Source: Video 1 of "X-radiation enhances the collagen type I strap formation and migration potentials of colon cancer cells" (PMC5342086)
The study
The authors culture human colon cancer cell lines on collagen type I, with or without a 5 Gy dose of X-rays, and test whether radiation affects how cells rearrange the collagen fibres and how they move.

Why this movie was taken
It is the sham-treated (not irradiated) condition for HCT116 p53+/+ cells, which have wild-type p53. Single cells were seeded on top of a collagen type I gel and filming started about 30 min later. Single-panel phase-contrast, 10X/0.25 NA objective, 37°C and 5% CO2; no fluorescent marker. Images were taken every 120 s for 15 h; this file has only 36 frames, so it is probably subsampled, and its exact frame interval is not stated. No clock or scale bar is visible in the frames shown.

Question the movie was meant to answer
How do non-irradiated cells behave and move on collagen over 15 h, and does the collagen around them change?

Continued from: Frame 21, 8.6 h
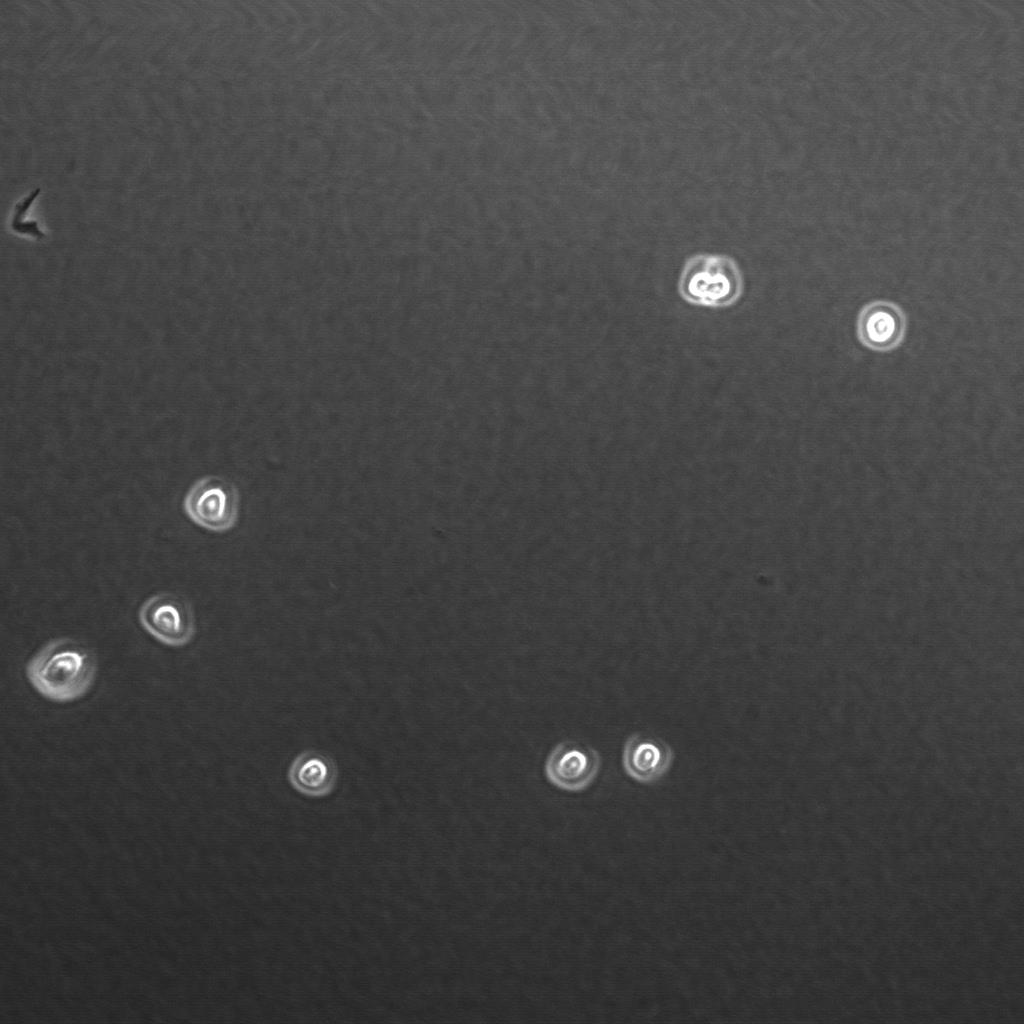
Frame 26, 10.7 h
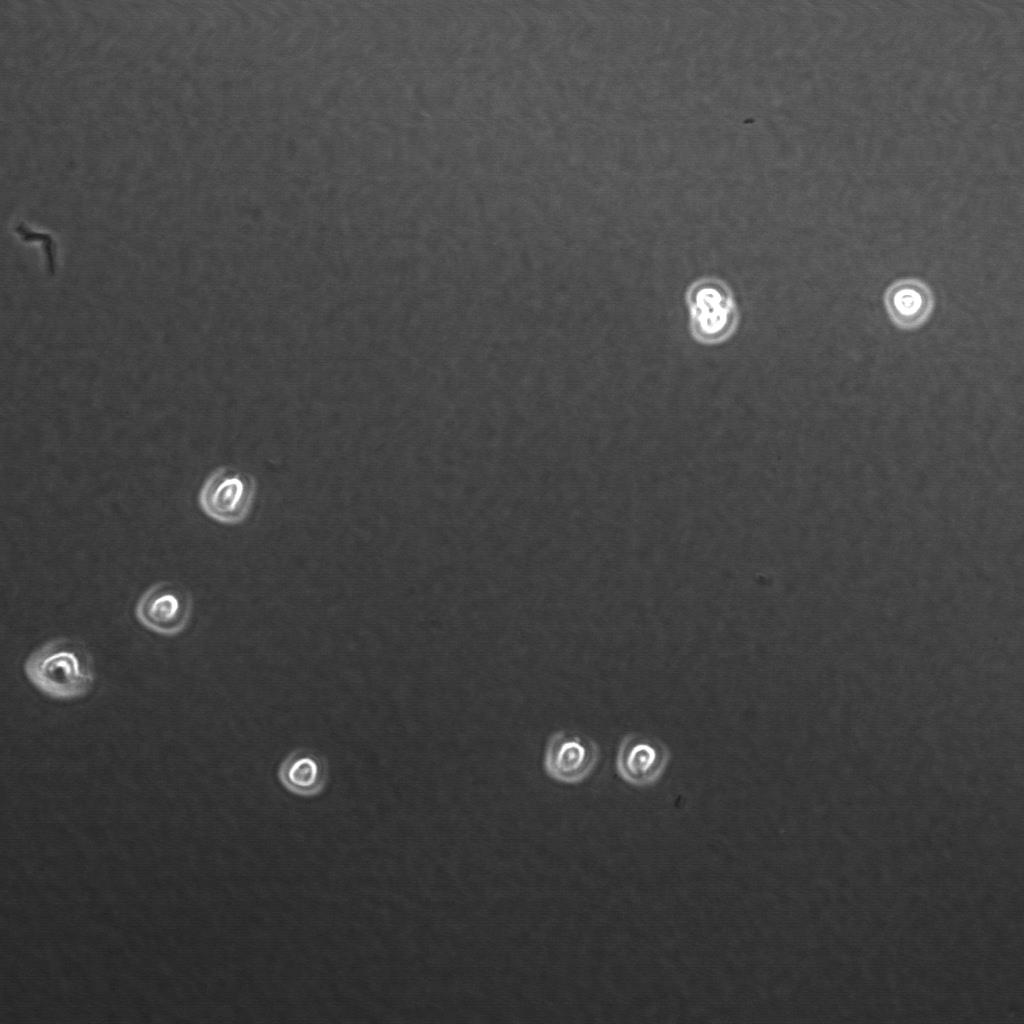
The left-hand upper HCT116 pair is still turning as a joined unit, which strengthens the case for two cells. From 8.6 to 10.7 h its axis rotates clockwise by a little over 75 degrees, with pauses but no visible reversal, in the same sense as its turn since 7.3 h, so it has now completed nearly half a turn. The outline becomes a figure of eight with a rim around each body. Colonies of another colon carcinoma line, T84, also rotate without physical confinement [PMC9943890]; opposed traction across a shared contact may drive the turning here. The pair has stayed together for about 5 h since it appeared, far longer than the 1.3 h encounter doublet. Incomplete abscission or a firmer E-cadherin junction between sisters could explain this, but neither can be seen. Its centre moves only about half a body width, mostly after 9.9 h.

The right-hand upper cell reverses again, ending about two-thirds of a body width away. The lower pair narrows its gap slightly by 9.9 h, then reopens it. The leftmost cell stays broad and almost stationary, consistent with firmer adhesion. No collagen tracts appear, even around the turning pair.

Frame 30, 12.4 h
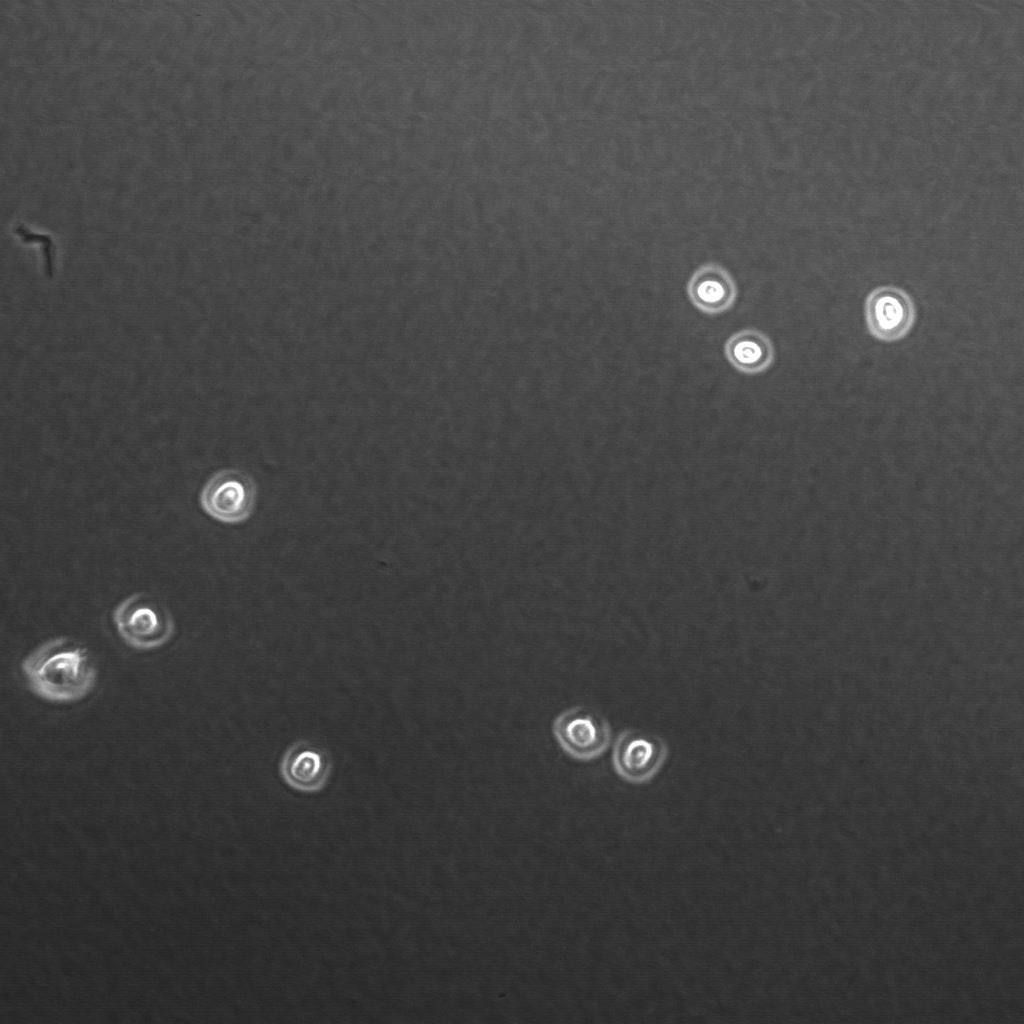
The two bodies of the left-hand upper pair have come apart into separate, nearly equal cells, which strongly supports division. They are still pressed together at 11.1 h, only narrowly joined at 11.6 h, and fully parted by 12.0 h; the gap then widens only slightly. Their clockwise turning ends, and the line between them swings back by about 20 degrees. The lower sister travels most of the distance, nearly a body width, so its traction probably broke the remaining link. That link lasted about 6 h. Adherent human fibroblasts usually finish abscission in 2 to 3 h, but after detachment and re-plating they can take far longer, especially on soft matrix, until traction breaks the bridge [PMC5823655]. A late, pulled-apart bridge on this gel is therefore as plausible as an E-cadherin junction.

The right-hand upper cell crawls toward the sisters, then turns back after 11.6 h. In the lower pair, one cell moves about half a body width and their rims now nearly abut. The newcomer's probable former partner edges toward the leftmost cell, which stays broad and angular. From 11.1 h short, fine spikes project from one edge of the leftmost cell's thick body, perhaps retraction fibres or small protrusions, or collagen it is gripping. No collagen tracts extend beyond it, or between the parting sisters.

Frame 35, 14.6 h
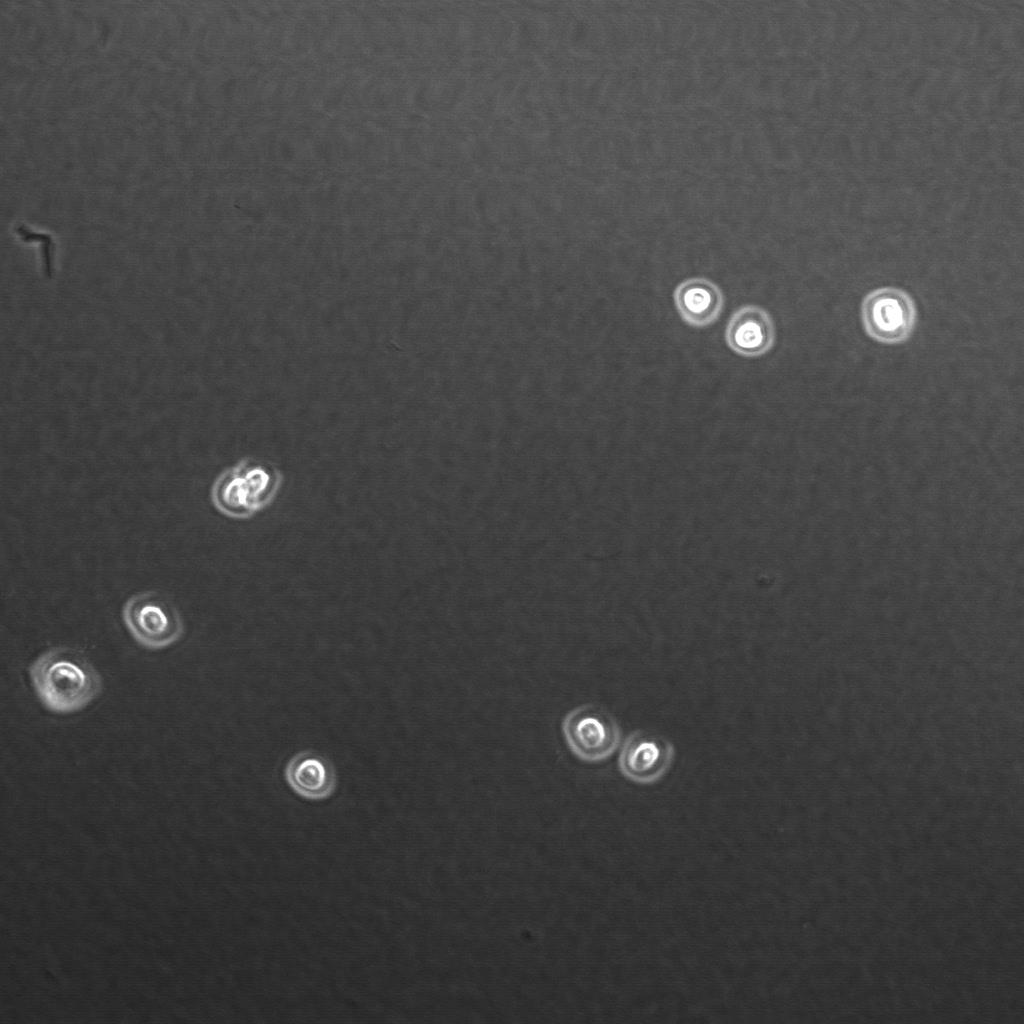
A second HCT116 cell, probably the newcomer that left the encounter doublet, has most likely divided. It is still a single body at 13.7 h but by 14.1 h shows two nearly equal bright bodies in one notched outline, which persist at 14.6 h. No neighbour came close enough to create this doublet. Mitotic rounding would be hard to spot in cells this compact. Without damage, p53-p21 signalling should permit cycling, so divisions fit the sham condition. Similar splits also occur in the companion movie that should show irradiated cells, so they cannot identify the file.

The first sisters did not simply disperse: their gap peaks at 12.9 h, then they draw together again, mostly before 13.7 h, until their rims nearly abut. Renewed adhesion or chance crawling could explain this.

The leftmost cell shifts by roughly a quarter of its width after 14.1 h, loses its spikes and leaves a few fine specks along the edge it vacated, possibly torn retraction fibres or membrane. The lower pair stays rim to rim for about 2 h, moving only slightly with the settled debris, so part of that shift is probably drift. A weak junction or low traction would fit. Still no collagen tracts appear.

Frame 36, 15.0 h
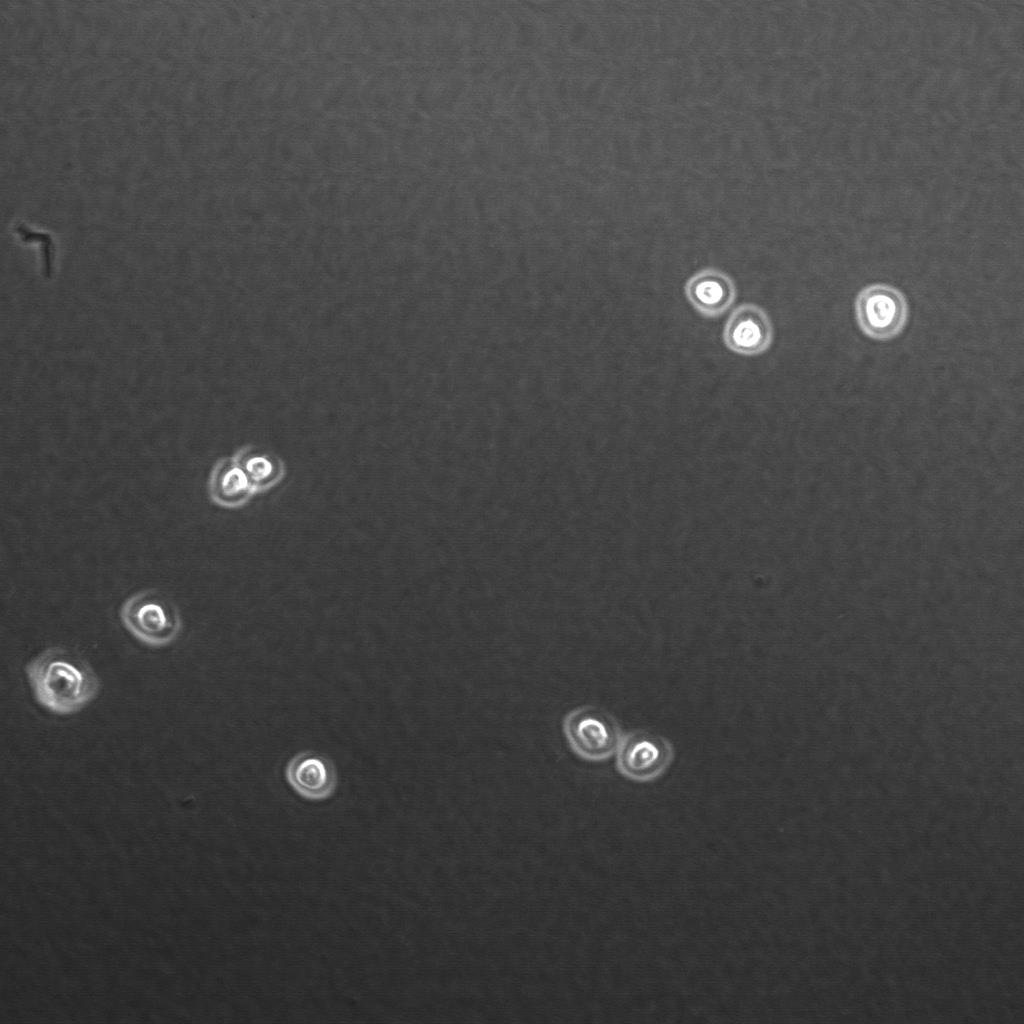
The second probable division now resolves more clearly into two HCT116 cells: their bodies separate slightly, each has its own rim, and a deeper cleft divides them. That favours daughters remodelling their cortex after cytokinesis over a single blebbing cell. They remain joined, as the first sisters did early on, but a midbody bridge or E-cadherin junction cannot be distinguished.

The first sisters draw closer until their rims touch, mainly because the upper one moves about a quarter of a body width. Renewed cell-cell adhesion is possible, though earlier contacts reversed. The lower pair also remains rim to rim. Other cells shift little more than the settled debris.

At the end, the leftmost cell is still the only clearly broad, flattened one, and no collagen tracts are visible. Over 15 h these cells adhered, wandered with little persistence and probably divided twice, without generating matrix alignment detectable here; finer fibre rearrangement remains possible.

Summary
HCT116 cells probably grip collagen I through integrins, push out weak actin protrusions and pull with myosin, while cortical tension keeps them thick and rounded. Seven of the eight cells present at 0 h stayed on the gel; the eighth, a small body, was probably loose. Rims widened by 2.6 h, though focus may contribute, and only the leftmost cell clearly flattened. Much of the shift in the first 0.4 h was the gel drifting as a sheet; from about 1.3 h the cells clearly crawled individually, turning and reversing. A newcomer, in view by 2.6 h, passed the leftmost cell, then formed a doublet with another neighbour that lasted about 1.3 h and parted by 6.4 h.

The left-hand upper cell became two bodies by 5.6 h. They rotated together, separated by 12.0 h, then drew back rim to rim by 15.0 h. A member of the former encounter doublet, probably the newcomer itself, became two bodies by 14.1 h. Eight tracked cells thus became ten without another arrival, which supports two divisions. Cytokinesis itself was not resolved.

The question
The movie answers the question partly. It shows cell behaviour fairly clearly: the cells stay compact, wander without lasting direction, make mostly reversible contacts and probably divide. The right-hand upper cell covers about 11 body widths of path, yet ends within half a body width of its start, and the leftmost cell barely moves; 2.6, 6.9 and 10.7 h show the changing neighbours.

For collagen, no tracts appear at any time, even between cells that touch or separate. Another movie of the study, by file order irradiated HCT116 cells, does show faint lines radiating from a cell cluster, so strong alignment can be visible in this kind of imaging. That argues against strong bundling here but cannot exclude fine fibre rearrangement without fibre labelling. File order supports the sham identity, but nothing in the frames proves it. With few cells and no matched comparison, the movie says nothing about a radiation effect.

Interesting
1. Probable sisters stayed joined for about 6 h, but the encounter doublet for only 1.3 h. Sisters may inherit a stronger E-cadherin contact or complete abscission late, as re-plated fibroblasts do on soft matrix [PMC5823655]. I am confident of the durations to within a frame interval, but not of the cause, with one case each. Labelling E-cadherin and the midbody, and blocking E-cadherin, would separate these ideas.

2. The sister pair rotated clockwise by nearly half a turn from 7.3 to 10.7 h while its centre moved little. Opposed traction across a shared junction could do this. I am fairly sure of the rotation; the mechanism is a guess. Traction microscopy and myosin inhibition, over many doublets, would test it.

3. The leftmost cell was broad and nearly stationary, with short spikes late on, while its neighbours stayed compact. It may have stronger integrin adhesion or lower cortical tension, or sit on a locally stiffer patch of gel. The difference is clear but rests on one cell. Imaging paxillin and active myosin together with collagen reflection, plus local stiffness mapping, would distinguish these.

